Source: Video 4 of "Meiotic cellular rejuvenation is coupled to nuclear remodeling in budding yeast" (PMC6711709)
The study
The authors film diploid Saccharomyces cerevisiae (SK1 background) going through gametogenesis, in which one cell undergoes meiosis I and meiosis II and forms gametes. They follow fluorescently tagged nuclear components in young and aged cells.

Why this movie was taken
It is part of a survey of GFP-tagged nucleoporins, the proteins that build nuclear pore complexes in the nuclear envelope, in young cells. This is a young cell (strain UB11513) with no mutation under test, in sporulation medium at 30°C. Nup170-GFP (apparently green) marks an inner ring complex nucleoporin. Htb1-mCherry (apparently magenta) marks histone H2B, so it shows the chromosomes and is used to stage meiosis. Single merged panel; wide-field, deconvolved, normally shown as maximum intensity z-projections. Live images were taken every 15 min for 15-18 h; no clock is printed. Playback is 4 time points per second, so file frames are repeated. Scale bar 2 µm.

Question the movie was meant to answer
Where is Nup170 relative to the chromosomes during gametogenesis, and does its distribution or signal change over time?

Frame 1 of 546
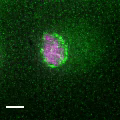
The diploid yeast cell still has one undivided nucleus, so it has not yet completed meiosis I. A single Htb1-marked chromatin mass fills an oval nucleus about 3 by 4 µm, which fits a premeiotic or prophase I cell, though histone signal alone cannot separate these.

Nup170 sits in the inner ring of the nuclear pore complex, the scaffold that helps anchor the transport channel where inner and outer nuclear membranes fuse. Here it forms a patchy, nearly complete rim around the chromatin, as expected for pores embedded in the envelope; Nup170 signal over the chromatin probably comes from pores on the upper and lower nuclear surfaces, collapsed by projection. The rim is weaker at one end, which may reflect uneven pore clustering. A chromatin-poor strip beneath part of the rim could be the nucleolus, but no marker confirms that.

Budding yeast keeps its nuclear envelope through both meiotic divisions. Spindles work inside it, and in meiosis II new prospore membranes grow around the four chromosome sets and package them into gametes. Pores could therefore travel with the chromosomes, or be left outside. The movie tests which course Nup170 takes, and whether its signal is later lost or renewed.

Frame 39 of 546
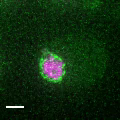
The cell is still at the single-nucleus stage after roughly 75 min, so meiosis I chromosome separation has not occurred. Htb1 remains one mass, but it looks brighter and more concentrated within a slightly shorter, rounder nucleus. This could reflect chromosome compaction in prophase I or added histone after premeiotic DNA replication, though a change in nuclear orientation or focus would look similar.

The nucleus shifts and changes shape between time points, from oval to tilted and elongated, then rounder. In yeast prophase I, actin-driven pulling on envelope-attached telomeres moves chromosomes and deforms the nucleus; that may contribute here, but 15-min sampling cannot resolve it.

Nup170 stays at the nuclear rim throughout, with no sign of pores leaving the chromatin. Its bright patches and gaps change position, and the weak end noted at the start does not persist as a fixed pore-poor region. A chromatin-poor zone still lies under part of the rim, compatible with the nucleolus but unproven.

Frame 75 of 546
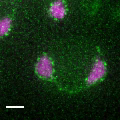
The cell has passed through anaphase I: by roughly 150 min, two Htb1 masses lie about 6 µm apart, having separated within a single 15-min step. Microtubules are unlabelled, but spindle elongation inside the closed nucleus probably pulled them apart. A thin, curved Nup170 bridge still links them, consistent with stretched, continuous envelope. Its bend may follow an unlabelled vacuole.

Before separation, the nucleus was already reshaping: chromatin formed a crescent beside an empty zone, then the envelope grew a beaded Nup170 extension, several µm long, without detectable Htb1. This could be nucleolar envelope or a protrusion drawn out by cytoskeletal forces; either way, pore-bearing membrane can extend beyond the chromosomes.

Both chromosome sets have inherited Nup170, so most pores appear to travel with chromatin in this division. The rims now look dimmer and more punctate, probably because a limited pore supply covers more envelope, although bleaching or partial Nup170 loss could contribute.

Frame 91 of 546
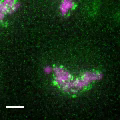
The cell has probably entered meiosis II, and its chromosomes are starting to part from its pores. By about 165 min the Htb1 masses were still separate, but the one farther from the thin Nup170 tail had compacted, and faint Htb1 had appeared in the bridge, supporting one continuous nucleus. One step later the masses lie closer together, overlapping or joined in a bent band about 6 µm long.

From one end, a round Htb1 body under 1 µm wide protrudes with no detectable Nup170 rim. It may be the tip of a chromosome set pulled out in early anaphase II into a forming gamete, though a stray fragment is possible. The opposite tip also extends slightly past the Nup170.

Meanwhile Nup170 gathers into brighter clumps around and between the masses. This argues against major loss as the cause of the earlier dimming, and suggests that pores, unlike in meiosis I, are beginning to stay behind.

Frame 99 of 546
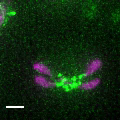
The cell has carried out anaphase II and left most of its Nup170 behind. Within one 15-min step, by about 195 min, the bent chromatin band has resolved into four Htb1 lobes, each roughly 2 µm long, two on either side of a Nup170 mass about 3 µm across. Unlike in meiosis I, the pores have not gone along as rims; the lobes carry little detectable Nup170.

Faint Htb1 tails and a thin Nup170 strand still reach toward the middle, so the envelope probably remains continuous, with pore-rich membrane gathered between four nearly pore-free lobes. The earlier rimless Htb1 body was therefore probably the tip of a chromosome set. Other work suggests that growing prospore membranes limit what enters each gamete; a barrier at their necks could hold pores back, but these membranes are unlabelled here.

The central signal's brightness fits pores crowding together, without requiring new Nup170. Faint Htb1 there may be lagging or excluded nuclear material.

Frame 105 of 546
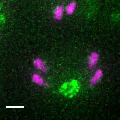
The cell now appears to have cut its gamete nuclei free of the pore-rich envelope. Within about 15 min, the Nup170 strand and Htb1 tails that reached the centre have withdrawn or broken, leaving gaps of roughly 1 µm or more. The four Htb1 sets have become shorter and brighter, probably as stretched chromatin recoils and compacts after anaphase II. Fission of the envelope near the prospore membrane necks would explain this, although a thin, pore-free membrane link would be invisible here.

The abandoned Nup170 has drawn in from about 3 µm to a rounded, patchy body about 2 µm across with dimmer patches inside, suggesting envelope that has resealed or collapsed into a separate compartment. Its central Htb1 is now barely detectable, so some of the earlier signal was probably lagging chromatin that has since cleared.

Faint Nup170 at some chromatin edges could be a few inherited or newly added pores, but is too near background to decide.

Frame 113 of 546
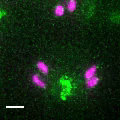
The cell is keeping its discarded pores apart from the four gamete nuclei, and the abandoned envelope is changing shape without yet being destroyed. Within one 15-min step, the rounded Nup170 body has become a ragged, clumpy strip about 2.7 by 1.3 µm. Its bright signal argues against bulk degradation at this stage. The membrane may be collapsing, folding or being squeezed by growing gametes, though rotation of a flattened compartment would look similar. Fainter surrounding haze could be small released pieces or out-of-focus pores.

The gamete nuclei continue compacting: the Htb1 tails have mostly gone, leaving brighter ovals about 1.5 µm long. One pair has moved closer together, from about 2 to 1 µm between centres, probably as the forming gametes settle; projection may exaggerate this. No Nup170 strand reconnects them to the centre, which supports the earlier inference of separation. Faint Nup170 specks at a few chromatin edges could be inherited or new pores, but do not yet form rims.

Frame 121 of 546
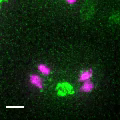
The abandoned envelope remains a single, deformable, pore-rich compartment about 15 minutes later. Its ragged Nup170 strip has drawn up into a compact body about 2 by 1.6 µm, still intensely bright, with a dim cleft inside. This return to a rounder outline weakens the idea of progressive collapse in the last note; folding, or a flattened sac turning to a new view, fits better. The fainter haze around it has shrunk, so if small pieces were released, they have not accumulated. Bulk degradation has not begun.

The gamete nuclei stay separate from this body, but Htb1 is now broader and less uniform, with the two nearer the Nup170 body dimmer. Chromatin may be starting to relax after anaphase II, although focus could contribute. Small Nup170 specks lie beside several nuclei, including one at a chromatin tip and a few around the upper nucleus of one pair. These could be early inherited or newly inserted pores, but they still form no continuous rim.

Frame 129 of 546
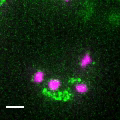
The abandoned envelope is now breaking up or being spread between the gametes, by about 255 min. Within one 15-min step, the compact Nup170 body has opened into a beaded, lacy arc just over 3 µm long beneath one gamete nucleus, plus a separate piece about 1.4 µm long beside another. Fragmentation fits best, though dim membrane could still connect the pieces. Signal is weaker per area but still substantial, so dispersal explains more of the change than destruction.

The gamete nuclei have rearranged at the same time: one pair has moved from about 1.2 to 3 µm apart, and most Htb1 masses are rounder and more compact, arguing against my earlier suggestion that chromatin was relaxing. Prospore membranes closing and gametes rounding up would probably move the nuclei and squeeze excluded envelope into the gaps between them; whole-cell rotation may contribute.

Faint Nup170 now follows much of the edge of one nucleus that lies clear of the arc, and shorter stretches of others. A minor pool of pores, retained or newly inserted, may therefore be gathering in the gamete envelopes.

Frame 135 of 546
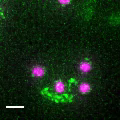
The discarded envelope is spreading through the space between the gametes rather than being destroyed. By about 270 min, the Nup170 arc still cups one gamete nucleus and has lengthened slightly, to roughly 3.5 µm, with a similar beaded brightness. The separate piece has become a clump with a thin strand about 1 µm long reaching back toward the arc. That strand weakens my last note's preference for fragmentation: the pieces may be parts of one sheet or network, stretched thin between them.

Arc and strand now partly outline a nucleus without touching its chromatin, as if the excluded membrane were moulded against the outside of a growing gamete, although no marker shows the gamete boundary.

The Htb1 masses are mostly rounder, and they are still being rearranged: one pair has parted from about 2 to 3 µm while the other has closed from 3 to 2.3 µm. Around the three nuclei outside the arc, very faint, uneven Nup170 now lines most of the chromatin edge, with brighter specks on it. This looks like the start of a sparse pore rim in the gamete envelopes, far dimmer than the excluded pool; one frame cannot tell inherited from newly inserted pores.

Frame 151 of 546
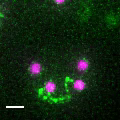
The excluded envelope is being stretched into a thin network around the gametes, and its pores are not returning to the chromosomes in bulk. By about 285 min, the Nup170 strand reached all the way to the arc, strengthening the idea of one connected membrane rather than separate fragments. By about 300 min, it has become beaded, with a small gap above the arc, so it may be breaking, or its pores may be clustering along membrane that is still continuous.

The arc still spans about 3.6 µm but is thinner and sparser. Further stretching, a more edge-on view or the first Nup170 loss could explain this; bright patches remain, so wholesale destruction has not happened.

The four Htb1 masses are compact and their spacing changes less now. The nucleus within the arc has moved toward one end, leaving a chromatin-free space that may be gamete cytoplasm or vacuole. Nup170 patches touch this nucleus and approach another, but projection could create contact. The nuclei clear of the network keep a faint Nup170 lining over roughly half or more of their edges. Its persistence over several steps favours sparse pores in the gamete envelopes over stray specks.

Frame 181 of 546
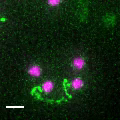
The excluded envelope persists for another hour, to about 360 min, as a pore-bearing network moulded between the gametes. The strand rejoined the arc by about 315 min, looked beaded and gapped again at 330, then recovered a nearly continuous line. My suggestion that it was breaking now looks weaker: pores shifting along continuous membrane, or tilting through the projection, fit better.

The arc now spans about 4.5 µm rather than 3.6. Its middle is thinner and dimmer, while the end beside one nucleus has curled into a bright loop about 1 µm across. Nup170 is probably being redistributed as membrane is pushed into space beside the growing gametes, although some loss from the middle cannot be excluded. Abrupt bulk destruction has not happened.

The four Htb1 masses stay compact and similarly spaced, so gamete arrangement has largely settled. Individual Nup170 specks flicker, but a faint lining persists over most of the edge of the nuclei away from the arc, and on the one beside the strand it is brighter at the edge than over the chromatin. That is the pattern of a sparse pore rim, and it shows no clear gain over this hour.

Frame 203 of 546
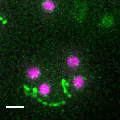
The excluded envelope is still intact enough to hold its pores, about 45 minutes on, but its network is being drawn out and is coming apart in places. By about 405 min, Nup170 spans roughly 5.1 µm rather than 4.5. The curled end closed into a ring at 375 min, then opened into two clumps. The strand is now separated from the arc by a gap of about 0.7 µm. Since earlier gaps closed again, pore-poor membrane could still bridge it.

The two nuclei flanking the arc's interior have parted from about 3.2 to 3.8 µm, while spacing within each original pair barely changed. Gamete growth or rounding would probably move these nuclei and stretch the membrane outside them, though a tilt of the whole cell could contribute.

Bright Nup170 persists, so bulk destruction has still not begun. Two Nup170 specks beside one nucleus at 390 min did not persist as clear spots, but the fainter rim does, lining most of the edge of the three nuclei outside the arc. The gametes therefore appear to hold a small pore pool of their own while the excluded network is still present.

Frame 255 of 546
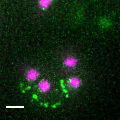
The excluded envelope is losing continuity, and perhaps some of its Nup170, over about 105 minutes (to roughly 510 min). The arc rejoined the strand at about 420-435 min, supporting the earlier suggestion of a pore-poor bridge. It then thinned gradually and broke into short beads. The curled end became a few weak specks and one compact spot, while the strand narrowed. Membrane fragmentation or pore clustering would both explain this. The network's bright signal falls by only about an eighth, which slow turnover or bleaching could cause; the surviving bright pieces argue against abrupt vacuolar destruction.

The network still spans about 5.2 µm, while the two inner nuclei have drawn closer, from about 3.8 to 3.3 µm. Continued stretching by parting gametes, my last explanation, therefore does not account for the breakup.

The four Htb1 masses remain compact, and their faint Nup170 lining persists; on two nuclei it is consistently brighter at the edge than over the chromatin. A patch about 0.4 µm wide now brightens the rim of the nucleus nearest the strand, possibly clustered pores there. The rim holds steady as the network dims, but its gain, if any, is too small to show pores moving from one to the other.

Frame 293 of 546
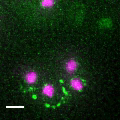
The excluded envelope keeps its pore-bearing framework for another 75 minutes or so, to about 585 min, even as its weaker parts fade. The arc and strand joined almost completely at about 540 min, separated, then became linked by small beads again. Recurrent gaps along the same path favour shifting pore clusters on persistent membrane over the irreversible fragmentation I raised last time. The strand has now split into a spot and a short rod, and the curled end is reduced to faint specks, but the compact spot nearby stays bright. Slow, uneven Nup170 loss remains possible, but bulk vacuolar destruction has not begun.

New Nup170 specks first appeared between the nuclei of the strand-side pair, and now a broken crescent lies along the outer side of one. They could be pores in the gamete envelope or displaced excluded membrane; their gap from Htb1 and changing position prevent a choice. The edge patch from the last note did not stay put, so it is better read as a passing bright stretch of the rim. The faint Nup170 rims themselves persist on the gamete nuclei at about the same brightness.

The other pair has parted from about 1.8 to 2.3 µm, so gametes are still adjusting.

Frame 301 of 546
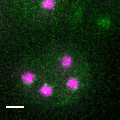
The cell has abruptly eliminated its excluded pores: within one 15-min step, by about 600 min, the Nup170 arc, strand and compact spot have all gone, leaving only faint haze. After hours of persistence, this speed and completeness fit vacuolar lysis, known to release proteases and acid into the mother-cell cytoplasm late in gametogenesis. The vacuole is unlabelled here, but in another cell of this study that carries a vacuole marker, the vacuolar outline and the excluded Nup170 vanish together. Acid also quenches GFP, so signal loss may slightly precede protein destruction. Bleaching or a focus change fits poorly, because all four Htb1 masses remain sharp and bright.

The gamete nuclei survive, as expected if closed prospore membranes shield them, and so do their faint Nup170 rims, unchanged in brightness on the two nuclei where they are clearest. That places this small pool inside the protected gametes rather than on excluded membrane lying against them. The haze between and around the nuclei may be Nup170 debris or autofluorescence. The broken crescent beside one nucleus also vanished, apart from a possible speck, so it was probably excluded membrane.

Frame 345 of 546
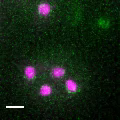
The gametes keep a small Nup170 pool after the mother cell destroys the excluded one. Over about 90 minutes, to roughly 690 min, the arc and strand never return, which supports irreversible destruction over temporary acid quenching. The diffuse haze between the nuclei also thins, perhaps as debris is degraded or lost.

With the network gone, faint Nup170 fringes trace half or more of the edge of each Htb1 mass. They are broken and uneven, and most complete at about 675 min, when they nearly encircle three nuclei. Bright spots shift between steps, but the lining itself recurs at every step, so pores in protected gamete envelopes are now the best explanation. The rims show no steady rise, so this interval gives no sign of rapid pore building.

Gamete nuclei held their arrangement until the last 15-min step, when one moved about 1.4 µm inward and its distance to the far nucleus fell from about 4.7 to 3.1 µm. The lysed mother cell may be collapsing around its gametes to form an ascus, though rotation could contribute.

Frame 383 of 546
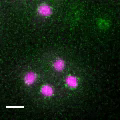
The gametes keep their small Nup170 pool through another 75 minutes or so, to about 765 min, as faint, broken rims on the chromatin edge. Most of the edge of three nuclei is lined at nearly every step, while bright spots on the rims come and go: a speck capped one nucleus at about 705 min and was gone a step later, and the nucleus at one side now has patches around much of its edge. This fits sparse pores in protected gamete envelopes, sampled near the detection limit. The fourth nucleus, whose Htb1 is dimmest and which may lie deeper, shows the weakest rim. There is little or no overall gain in Nup170, and the excluded network stays absent.

The gametes are still shifting, now slowly. The nucleus that had jumped inward drifts back outward, from about 2.4 to 3.1 µm from the one opposite, while one neighbouring pair closes from 2.6 to 2.3 µm, giving a diamond-like arrangement. This weakens my suggestion of inward ascus collapse; gametes rolling or settling within the ascus, or rotation of the whole ascus, fit better.

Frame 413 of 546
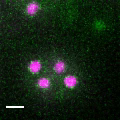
The gametes hold faint Nup170 rims for about another hour, to roughly 825 min, and these become a little easier to see. Nearly the whole edge of three nuclei is now lined, and the rim on the brightly labelled nucleus at one side is brighter than an hour before, while its Htb1 is steady. That would fit pores being added slowly in a protected gamete envelope, though a small change of depth could do the same. Bright specks still shift on and beside the rims: one lies just off one nucleus at about 795 min and is not seen there a step later, when another appears beside a different nucleus. Faint haze below the lower pair lacks the form of the old network, so it is probably not returning excluded membrane.

The gametes spread slightly at first, then rearrange abruptly in the last 15-min step. One nucleus moves more than 1 µm, and the spacing of one opposite pair falls from about 3.4 to 2.5 µm. Htb1 brightens in that nucleus and dims in its neighbour, suggesting that the ascus or its gametes have rolled and changed focal depth. Tightening of the lysed mother cell remains possible.

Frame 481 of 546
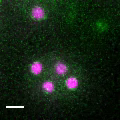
The gametes largely settle into their new arrangement over the next 135 minutes or so, to about 960 min, and one of them now shows a nearly complete Nup170 rim. On the brightly labelled nucleus at one side, Nup170 encircles almost the whole chromatin mass at most steps and is clearly brighter at the edge than over the chromatin, as expected for pores spread around a gamete nuclear envelope. Two other nuclei have fainter, uneven rims, and a brighter patch on one at about 870 min fades within a step or so. The nucleus with the dimmest Htb1 has only a blurred lining, probably because it is out of focus. The clear rim argues that pores are sparse in the gametes but not absent, and the excluded network has not returned, further supporting irreversible destruction.

Three nuclei end within about 0.1 µm of their starting spacing, after a brief shift at about 840 min, while the fourth moves by roughly 0.4 µm, opening the gap to one neighbour from about 2.0 to 2.4 µm. The abrupt rearrangement in the last note was therefore largely a single step, which fits a roll of the ascus or its gametes better than continuing collapse of the lysed mother cell.

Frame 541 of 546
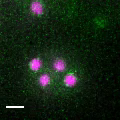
The gametes end the movie at about 1080 min (18 h) with faint but persistent Nup170 rims, dimmer than the premeiotic rim. The brightly labelled nucleus at one side keeps the clearest ring, brighter than just after the excluded pool was destroyed although its Htb1 has barely changed. Slow addition of pores would explain this, though a change of depth could contribute, and the other nuclei show smaller or no gain. Bright patches still move: a speck caps one nucleus at about 1050 min and dims a step later, and by 1080 min an arc marks one side of the ringed nucleus. I cannot tell inherited pores from new ones here. In other work with the same markers, Nup170 was likewise mostly excluded yet distributed around gamete nuclei (PMC9754704).

Three nuclei keep their spacing within roughly 0.1 µm, while the fourth moves unevenly toward one neighbour, from about 2.4 to 2.0 µm, probably as its gamete settles in the ascus.

Overall, Nup170 follows the chromosomes through meiosis I, largely separates from them in meiosis II, and persists in excluded envelope until abrupt loss consistent with vacuolar lysis. A minor pool lines the four surviving gamete nuclei through that loss.

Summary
Budding yeast divides its chromosomes inside a persistent nuclear envelope, so each division must also apportion nuclear pores. At first, Nup170 lines the rim of one nucleus. In anaphase I (by about 150 min), both chromosome sets carry Nup170, linked by a thin envelope bridge. Meiosis II works differently: from about 180 min Nup170 clumps around the chromatin, and by 195 min four Htb1 lobes have left most of it in a central mass. By 210 min the visible connections are gone, probably because the envelope was cut near unlabelled prospore membranes. The excluded envelope keeps its pores for hours, spreading from about 255 min into a beaded network moulded between the gametes, and its bright signal falls gradually, by roughly 40%, by 585 min. Meanwhile faint Nup170 appears along the edges of the gamete nuclei, from about 255-270 min. By 600 min the network vanishes within one time step, consistent with vacuolar lysis destroying mother-cell contents. The four gamete nuclei survive with their faint Nup170 rims until about 1080 min.

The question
Nup170 surrounds the chromosomes before and through meiosis I, mostly separates from them in anaphase II, and disappears with the excluded envelope. A small remainder lines the gamete nuclei. The movie answers this clearly for the bulk pool: frame 1 shows the rim, frame 75 inheritance by both sets, frames 99-105 separation, frames 113-293 persistence, and frame 301 abrupt loss. For the gametes, a faint, uneven rim is present from about frames 129-135, survives the loss at frame 301, and forms a nearly complete ring around one nucleus by frame 481. It cannot separate inherited from newly inserted pores. Degradation is inferred, since acid can quench GFP, although the network never returns. This is one cell.

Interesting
1. Before anaphase I, the envelope grew a Nup170-bearing extension without detectable Htb1. It could be nucleolar envelope or membrane drawn out by cytoskeletal forces. I am fairly sure it exists, unsure of its identity. A nucleolar marker and faster imaging, with actin or microtubule disruption, would test this.

2. The excluded network's gaps repeatedly closed along the same path between about 285 and 585 min. Pores may cluster and shift on continuous membrane, though tilt or focus could mimic this. Confidence is moderate; a luminal or general envelope marker with photobleaching, or electron tomography, would show continuity.

3. The gamete nuclei had little or no detectable Nup170 rim at 210 min, a faint one from about 255-270 min, and kept it unchanged through the step that destroyed the excluded pool. Gametes may therefore assemble a first small set of pores hours before lysis, or concentrate a few inherited ones as their nuclei round up. On one nucleus the rim later brightened by roughly two thirds between 600 and 1080 min while Htb1 stayed steady, which hints at slow pore addition. I am confident of the rim, less so of the gain, which depth could affect. Photoconvertible Nup170 would distinguish inherited from new protein, electron microscopy could count pores, and blocking synthesis of new Nup170 after meiosis II would show whether the rim needs it.

